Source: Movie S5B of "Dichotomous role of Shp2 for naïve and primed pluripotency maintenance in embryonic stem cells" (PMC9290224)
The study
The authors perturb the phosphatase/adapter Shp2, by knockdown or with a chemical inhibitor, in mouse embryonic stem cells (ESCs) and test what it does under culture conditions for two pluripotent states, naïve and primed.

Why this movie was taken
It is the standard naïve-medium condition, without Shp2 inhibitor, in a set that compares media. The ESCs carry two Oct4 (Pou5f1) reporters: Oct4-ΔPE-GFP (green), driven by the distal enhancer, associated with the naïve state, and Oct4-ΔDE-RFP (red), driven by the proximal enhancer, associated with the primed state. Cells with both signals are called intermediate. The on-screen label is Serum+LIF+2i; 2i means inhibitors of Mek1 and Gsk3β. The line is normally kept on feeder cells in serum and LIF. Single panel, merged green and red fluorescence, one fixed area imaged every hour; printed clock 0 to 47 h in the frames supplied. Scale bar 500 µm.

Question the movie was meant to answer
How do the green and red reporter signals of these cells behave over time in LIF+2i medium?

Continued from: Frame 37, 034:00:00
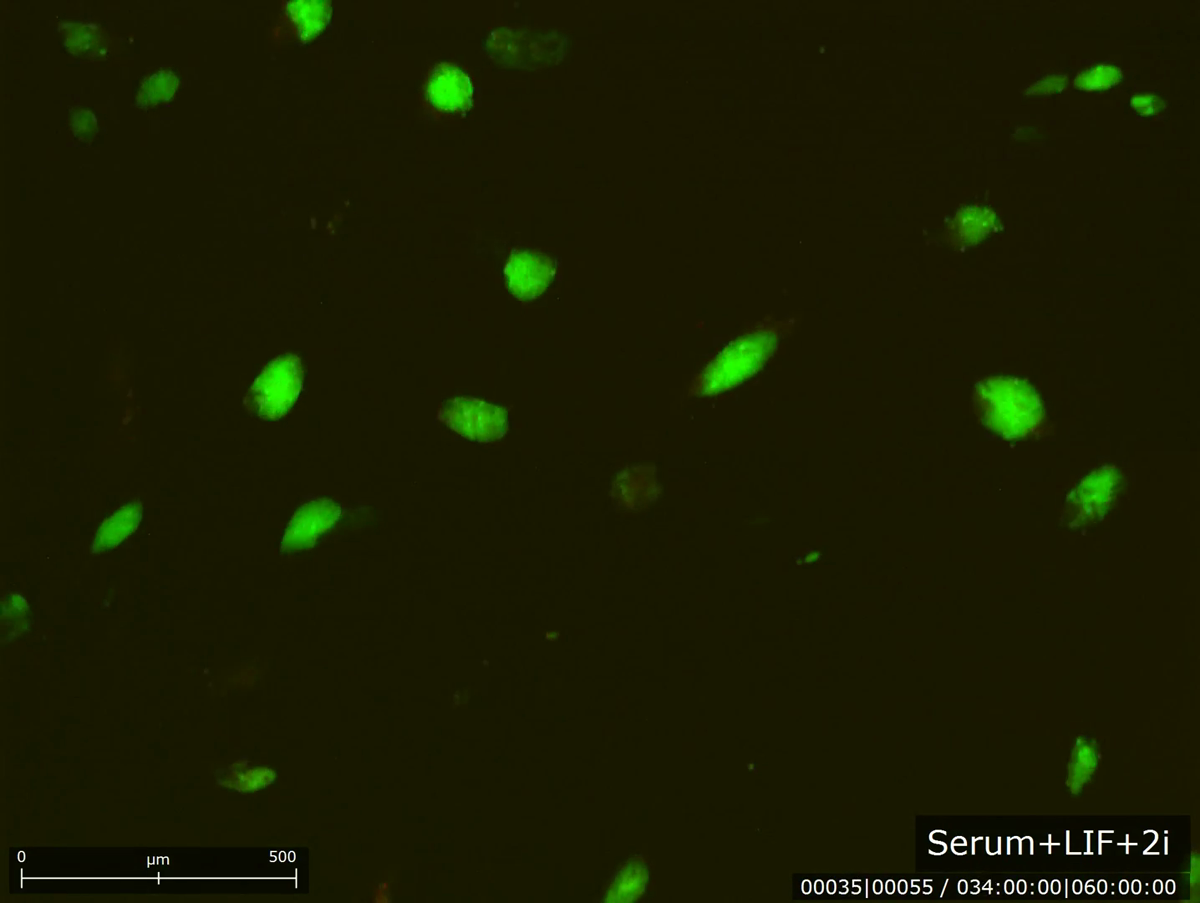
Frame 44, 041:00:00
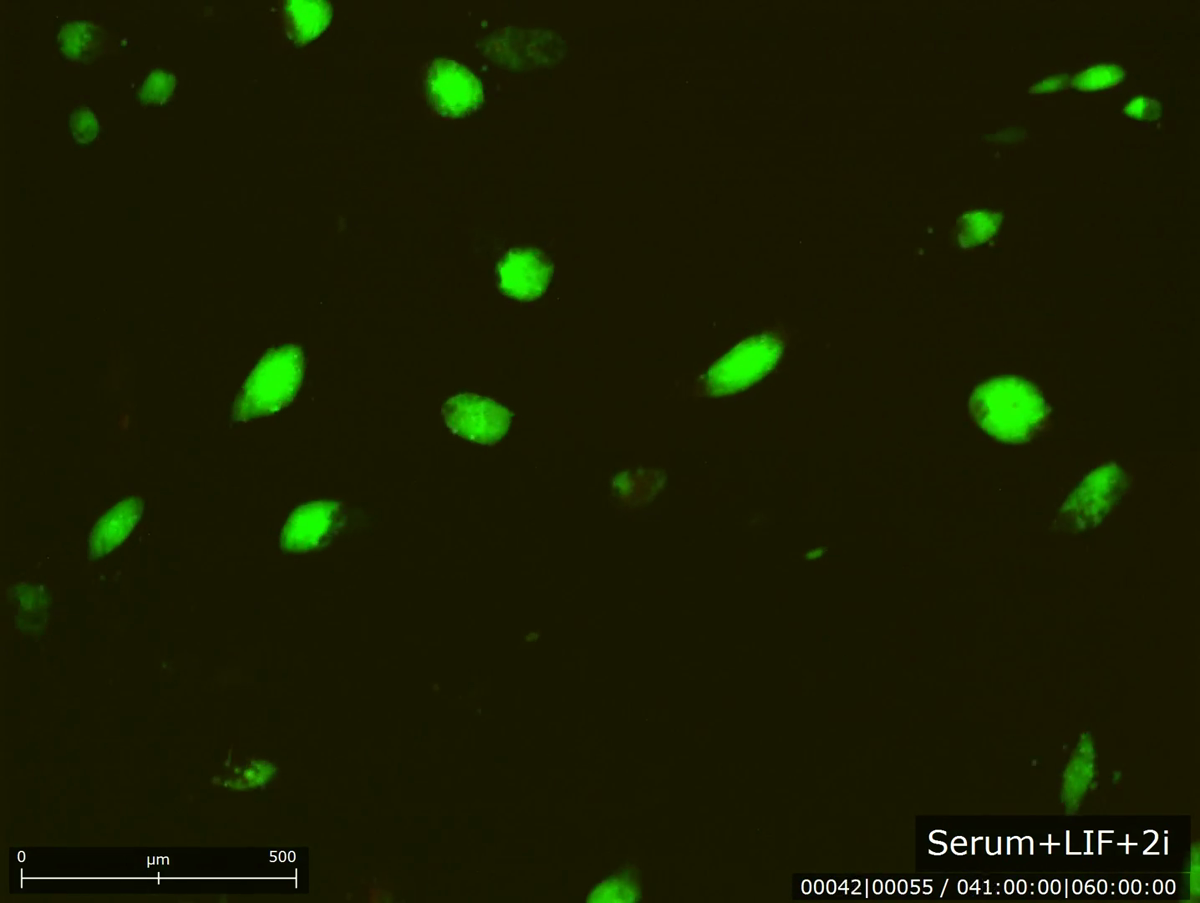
The population now reads mostly as distal-enhancer users, because surviving GFP-high colonies enlarge and brighten while their residual RFP falls. The large right-hand colony fills out into a rounder GFP mass with only a trace of marginal RFP, and the colonies at the top lose their RFP fringes. With little RFP debris beside them, and RFP dropping inside the colony cores too, dilution or decay of old protein after proximal-enhancer silencing is increasingly plausible. The large GFP colony toward the left grows, then draws into a spindle by 40–41 h, so shape stays plastic even as reporter state settles.

The upper-right colony sheds more specks, then tightens into a smaller, smooth, brighter GFP body. The lower-right spindle also sheds specks. GFP is not uniformly raised: the left-edge colony spreads and dims, and the paired group near the top keeps its low GFP while the colonies around it brighten. The dim central group is now changing state: a GFP patch brightens sharply on one flank and a thinner GFP rim appears on the other, around a middle that still holds fading RFP. Total GFP in the group rises by about a quarter, so either some of its cells are switching on the distal enhancer or a few GFP-high cells are expanding there.

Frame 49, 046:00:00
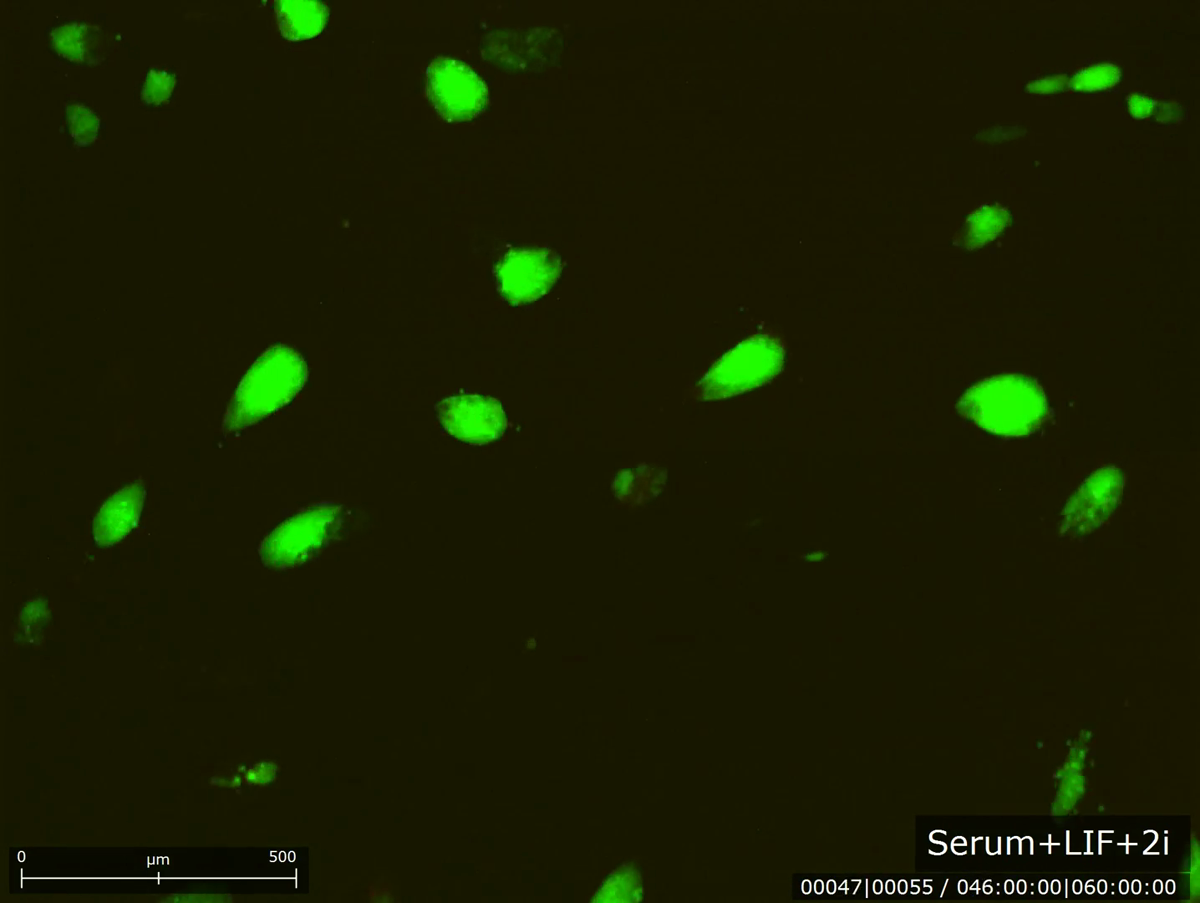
The culture is now mainly expanding the GFP-high colonies it has kept, with RFP almost gone from them. The large GFP colony toward the left broadens and its bright core fills more of it, while the lower-left GFP colony lengthens, mostly after 43 h, covering nearly a third more area than at 41 h. Proliferation with sustained distal-enhancer output probably explains this, though spreading adds area too and saturated GFP could hide weak RFP. The large right-hand colony changes from round to pointed, so shape remains independent of reporter state.

Loss continues in GFP-positive cells: the lower-right spindle, already shedding, turns into a beaded, ragged strip at one end from about 44 h, and the ragged lower-left group separates into pieces, both fitting apoptotic fragmentation. Distal-enhancer activity thus does not itself protect cells.

The left-edge colony draws together rather than continuing to spread and dim, so its earlier fading was not steady decline. The dim central group keeps moving toward distal-enhancer use: its GFP rises by about another 30% since 41 h while its RFP drops by a fifth. It still shows some RFP in the middle after almost two days in 2i, whether through stable protein or residual proximal-enhancer activity.

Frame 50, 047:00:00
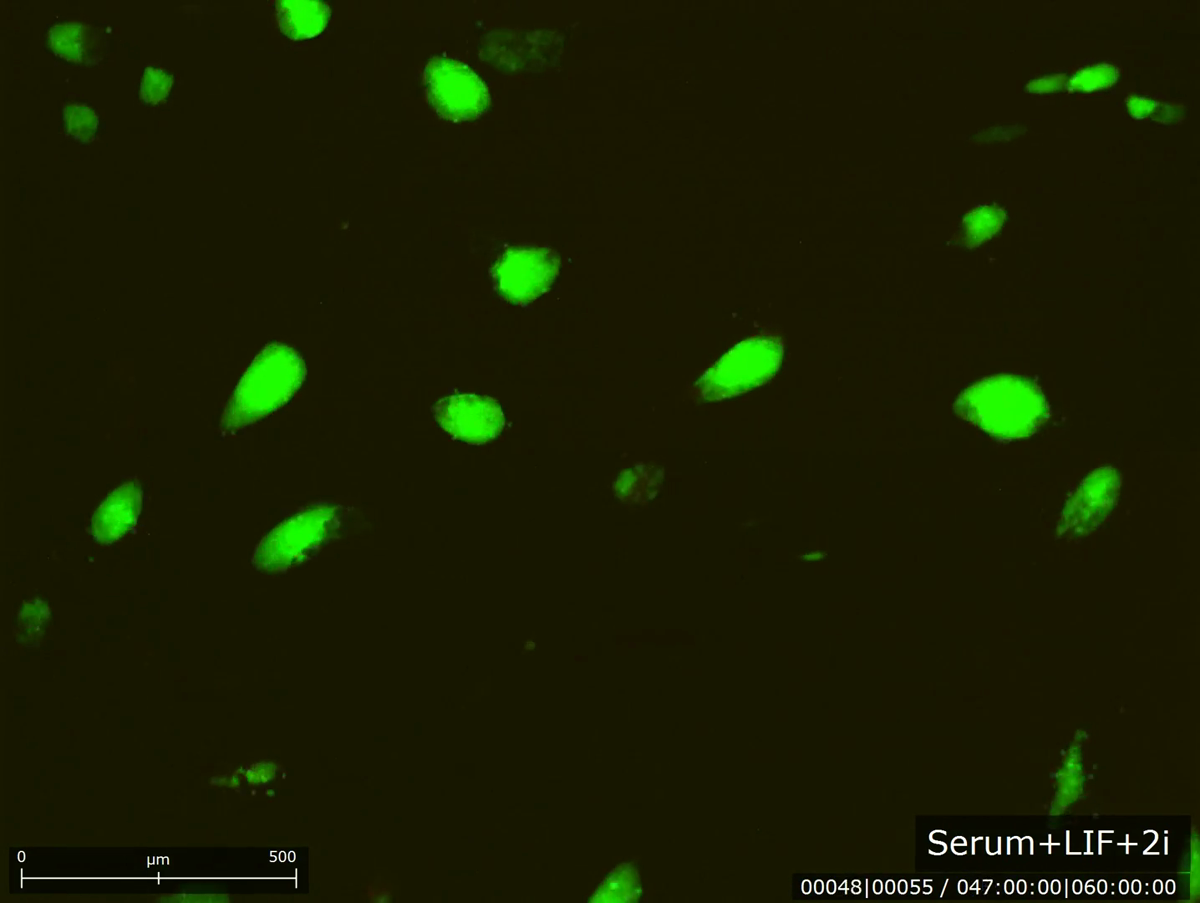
The retained GFP-high colonies hold their distal-enhancer state through this last hour, with little change beyond a small shift shared by the whole field. The lower-left GFP colony lengthens slightly at its rounded end, continuing its trend since 43 h, which fits slow proliferation or spreading. Fragmentation continues in the ragged lower-left group, where the main GFP piece shrinks and new specks appear below it. The beaded end of the lower-right spindle narrows, with specks still beside it, probably dying cells detaching.

The central group still carries some RFP, but its GFP patch and rim brighten further, so this late group is converting or being overgrown rather than holding an intermediate state.

Over 47 h in LIF+2i, the mixed population becomes fewer, larger, mostly GFP-high colonies: roughly twenty-five lit groups remain of some forty, partly because some merged, yet the lit area is about 1.6 times larger and total GFP at least fivefold higher. RFP first rose by about 30%, peaked near 13–15 h, then fell by roughly two thirds. Death of RFP-carrying groups and falling RFP density inside intact colonies ran in parallel from about that time. That fits selection plus proximal-enhancer silencing with dilution of old protein, but without single-cell tracks their shares cannot be separated.

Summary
Mouse ESCs can drive Oct4 from a distal enhancer (ΔPE-GFP, naïve-associated) or a proximal one (ΔDE-RFP, primed-associated). From other work, LIF and 2i favour the naïve network. At 0 h about forty small lit groups vary in GFP, and many are intermediate. Both reporters rise at first; total RFP peaks near 13–15 h at about 30% above its start. From then on two processes run together. Between about 16 and 26 h many RFP-carrying or weakly lit groups bead and disperse, probably by apoptosis. Meanwhile the surviving colonies grow and brighten in GFP, and their RFP density falls in core and rim alike. In the large right-hand colony total RFP barely changes from 12 to 19 h as the colony enlarges, so dilution after proximal-enhancer silencing is a likely contributor. By 47 h roughly twenty-five lit groups remain, mostly larger and GFP-high, some having merged, while some GFP-positive groups still fragment. Selection, enhancer switching and growth of GFP-high cells probably act together, in unknown proportions.

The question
In LIF+2i, total GFP rises at least fivefold, while RFP rises briefly and then falls by about two thirds from its peak. The large right-hand colony shows the sequence at 0, 19, 29, 41 and 47 h: mixed, GFP with an RFP-rich patch, then almost wholly GFP. In the companion movie in serum+LIF without 2i, the same cells instead increase RFP about fourfold by 29 h and keep RFP-rich colonies to 47 h. The RFP decline here is therefore not mere bleaching and can reasonably be linked to 2i, though each medium is only one field. A jump shared by the companion wells at 30 h, probably plate handling, makes the RFP drop at that hour unreliable, and saturated GFP after about 33 h means its late rise is underestimated. The movie answers clearly for the population, but cannot separate conversion from selective loss in individual cells.

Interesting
1. RFP-rich margins of GFP colonies (12–29 h) mostly mark where GFP is low: the RFP signal itself is as strong or stronger in the core, where cells carry both proteins. Distal-enhancer output seems to rise first in colony centres, yet in the dim central group it rises at the periphery. Local density, thickness or clonal origin might decide; I am confident of the pattern, not the cause. Test by confocal single-cell tracking with nuclear labels and short-lived reporters.

2. Weakly lit groups of either reporter often fragment early, yet the dim central group survives with flat GFP and falling RFP, then gains GFP from about 35 h until it has nearly doubled by 47 h. It might be late enhancer switching or expansion of a few GFP-high cells; I am moderately confident it is a real late rise. Test with a live caspase reporter and single-cell tracking, relating starting intensity to fate.

3. The paired group near the top persists from 34 to 47 h with little visible RFP and low, steady GFP density while its neighbours brighten. It might be leaving pluripotency, silencing the transgene or merely thin; my confidence is low. Test by staining for Oct4, Nanog and lineage markers, or by sorting and replating.

